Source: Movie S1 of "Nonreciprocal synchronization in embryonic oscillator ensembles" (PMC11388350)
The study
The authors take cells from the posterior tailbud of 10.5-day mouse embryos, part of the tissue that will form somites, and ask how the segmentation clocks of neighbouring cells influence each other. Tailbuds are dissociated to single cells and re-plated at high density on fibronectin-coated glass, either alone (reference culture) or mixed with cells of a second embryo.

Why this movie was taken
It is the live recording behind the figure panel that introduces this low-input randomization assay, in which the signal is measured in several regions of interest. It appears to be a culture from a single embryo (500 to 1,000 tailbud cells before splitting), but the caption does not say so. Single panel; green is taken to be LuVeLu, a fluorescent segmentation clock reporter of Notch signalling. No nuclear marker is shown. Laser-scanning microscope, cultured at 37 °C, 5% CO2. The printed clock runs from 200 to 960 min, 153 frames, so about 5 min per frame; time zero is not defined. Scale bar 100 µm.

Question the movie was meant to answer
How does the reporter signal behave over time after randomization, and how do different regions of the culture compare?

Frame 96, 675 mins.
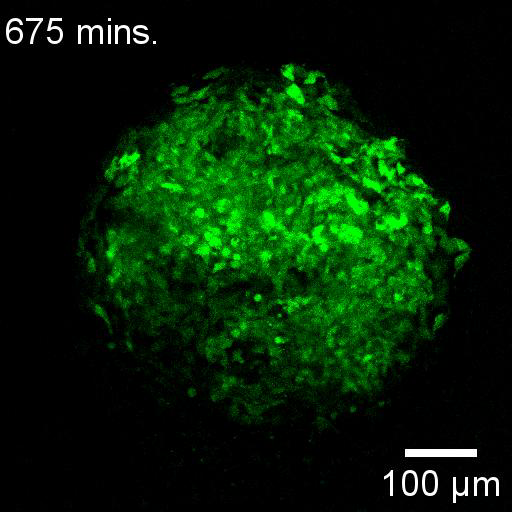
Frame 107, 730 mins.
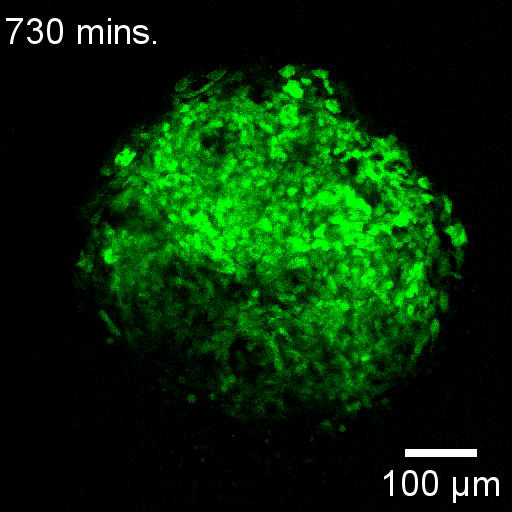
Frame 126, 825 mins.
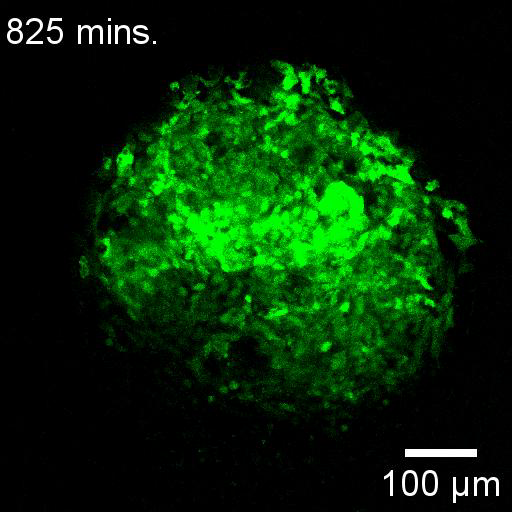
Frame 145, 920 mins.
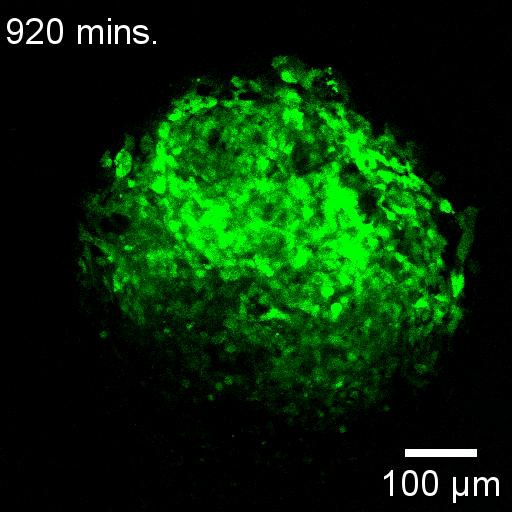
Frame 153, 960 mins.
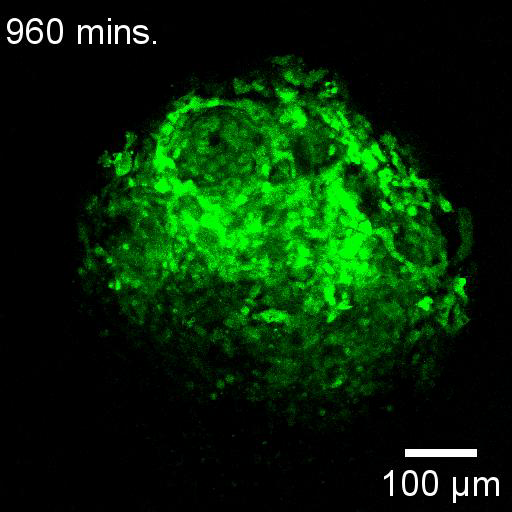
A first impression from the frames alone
Reporter-high cells condense into a smooth-edged mass at the fourth pulse and loosen again about one cycle later. Separate bright cells merge between about 730 and 760 min into a dome about 70 µm wide with a smooth convex border. The border holds through the fall, then dim spaces open from about 850 and it is lost by about 905. The rounded edge suggests raised adhesion or border tension, and the lifetime is roughly one clock period. This could be an unsuccessful somite-like compaction gated by the clock, but with a single event the link to the clock is a guess. Saturation can make neighbouring bright cells look fused and can exaggerate smoothness.

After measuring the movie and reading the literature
Bright smooth-edged patch, no condensation shown
One bright patch with an unusually smooth edge appears in the one mouse tailbud culture filmed, but one side of that edge was already there in the previous clock cycle, and brightening in place plus display saturation can account for most of the apparent merging, so packing together of cells is not shown.

Cells from the mouse tailbud, scattered and re-plated, rebuild several small oscillating territories. The first reader saw bright cells fuse into a smooth dome at the fourth pulse and loosen about one clock cycle later, and suggested a failed somite-like compaction. What that claim needs most, cell packing and repetition, cannot be tested: there is one event in one culture, no membrane marker, the dome is saturated, and the other movie has no images.

The dome is real as a picture. It is about 70 µm wide, and at 830 min its border is smoother than all but about 1 of 1,480 arcs around random bright points. Smooth arcs cluster there from 745 to 865 min, although a second site in the left band also scores in that window. The authors' own still shows the dome at the edge of ROI 4, without comment in the passages read.

Compaction is not shown. The north-east side became a strong edge at about 585 min, in the previous pulse, and stayed within about 2 µm from 685 to 825 min; the north side moved outward. Image flow found no convergence at 735-760 min. That null is limited, since the method was validated on an unclipped frame only.

Brightening can account for most of the change. The cap rises from 192 to 246 grey levels, with 82% of pixels then above 240. A single gain plus clipping applied to frames of 615-705 min gives a cap of the same mean and clipped fraction and nearly the same flatness. The gap beside it darkened earlier, sharpening the edge from outside.

Several measurements go the other way. The upper-left part fills only at about 725-745 min. Smoothness improves until 825 min. Without gain, the cap's pattern is no better preserved than in the left band. Flow shows weak convergence before and after the pulse, near spatial noise, and the cap loses 24% of its area after 780 min. Slow rearrangement therefore stays possible.

The ending differs from the description: the border roughens after 885 min, but the cap shows no measurable fall and is still largely saturated at 945. A dim pocket said to open at 850 min is visible by 745-760.

The nearest known result, from the same laboratory, is that cells at the periphery of such foci slow, stop oscillating and turn on Mesp2. That these cells are of this kind is inference. What remains new is one unexplained smooth-edged bright patch. Unsaturated stacks with a membrane marker, in repeat cultures, would decide it.

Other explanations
1. Clock-gated, adhesion-driven compaction then loosening (about 8%). For: smoothest interior border found, lasting about 120 min, near the 140-155 min peak spacing; a second smooth arc at the left band in the same window. Against: no measured convergence at 735-760 min, edge fixed or moving outward, part of the edge already present in the previous cycle, no measurable fall in the cap, one event only, so a link to phase has no count behind it.
2. Slow local rearrangement or compaction not tied to the clock (about 20%). For: weak convergence at 675-730 min (-0.012, -0.007; grid SD about 0.01) and at 885-910 (-0.015; grid SD 0.009), rounding up to 825 min, cap area down 24% and width down from 79 to about 50 µm after 780 min. Against: all near the noise, and the narrowing accompanies roughening; thresholded area also depends on brightness. Not excluded.
3. Focus change or a local pile of cells alone (about 2%). Against: neighbouring cells stay sharp and regional oscillations continue. No splices or repeated frames: frame-to-frame differences change smoothly. Local thickness itself is untested.

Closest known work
Nearest, PMC4752819 (Tsiairis and Aulehla 2016; opened in passages). Same: re-aggregated LuVeLu cells form several foci at least 100 µm apart; the periphery slows, stops oscillating and switches on Mesp2; foci also form from tailbud-only cells; adhesion-driven sorting is discussed for mixed axial origins. Differs: passages read describe no transient smooth-edged mass. Left as new: only the picture of one smooth-edged bright cap beside a dim gap, without a shown cause.
PMC12516320 (Hes7-Cdh2, 2025; opened): Cdh2 mRNA is dynamic and lowered Cdh2 caused clustering, which leaves room for adhesion effects; Cdh2 protein is a rather steady posterior-high gradient, which argues against adhesion cycling within one period.
PMC9050736 (human somitoids; opened): segmentation coincides with clock oscillations, but epithelial somites need Matrigel, which is absent from the medium described here.
PMC2776510 (abstract seen in a check, not opened): Lfng has a stripe at the cranial end of the PSM, a possible reason for lasting reporter signal.

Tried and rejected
Two scripts gave no output and were rewritten. The first arc scan was dominated by the outer margin and its print was cut off, so it was repeated on interior points. Fixed-threshold component areas were unstable because the mass joins the inner band; a bounded cap measure was used. Movie S2 was opened and has no images. Not run: flow control on a clipped frame. On re-checking, the first version of this report was narrowed: it compared gain-corrected cap correlations with uncorrected controls, called the whole border pre-existing, and overstated the flow null.

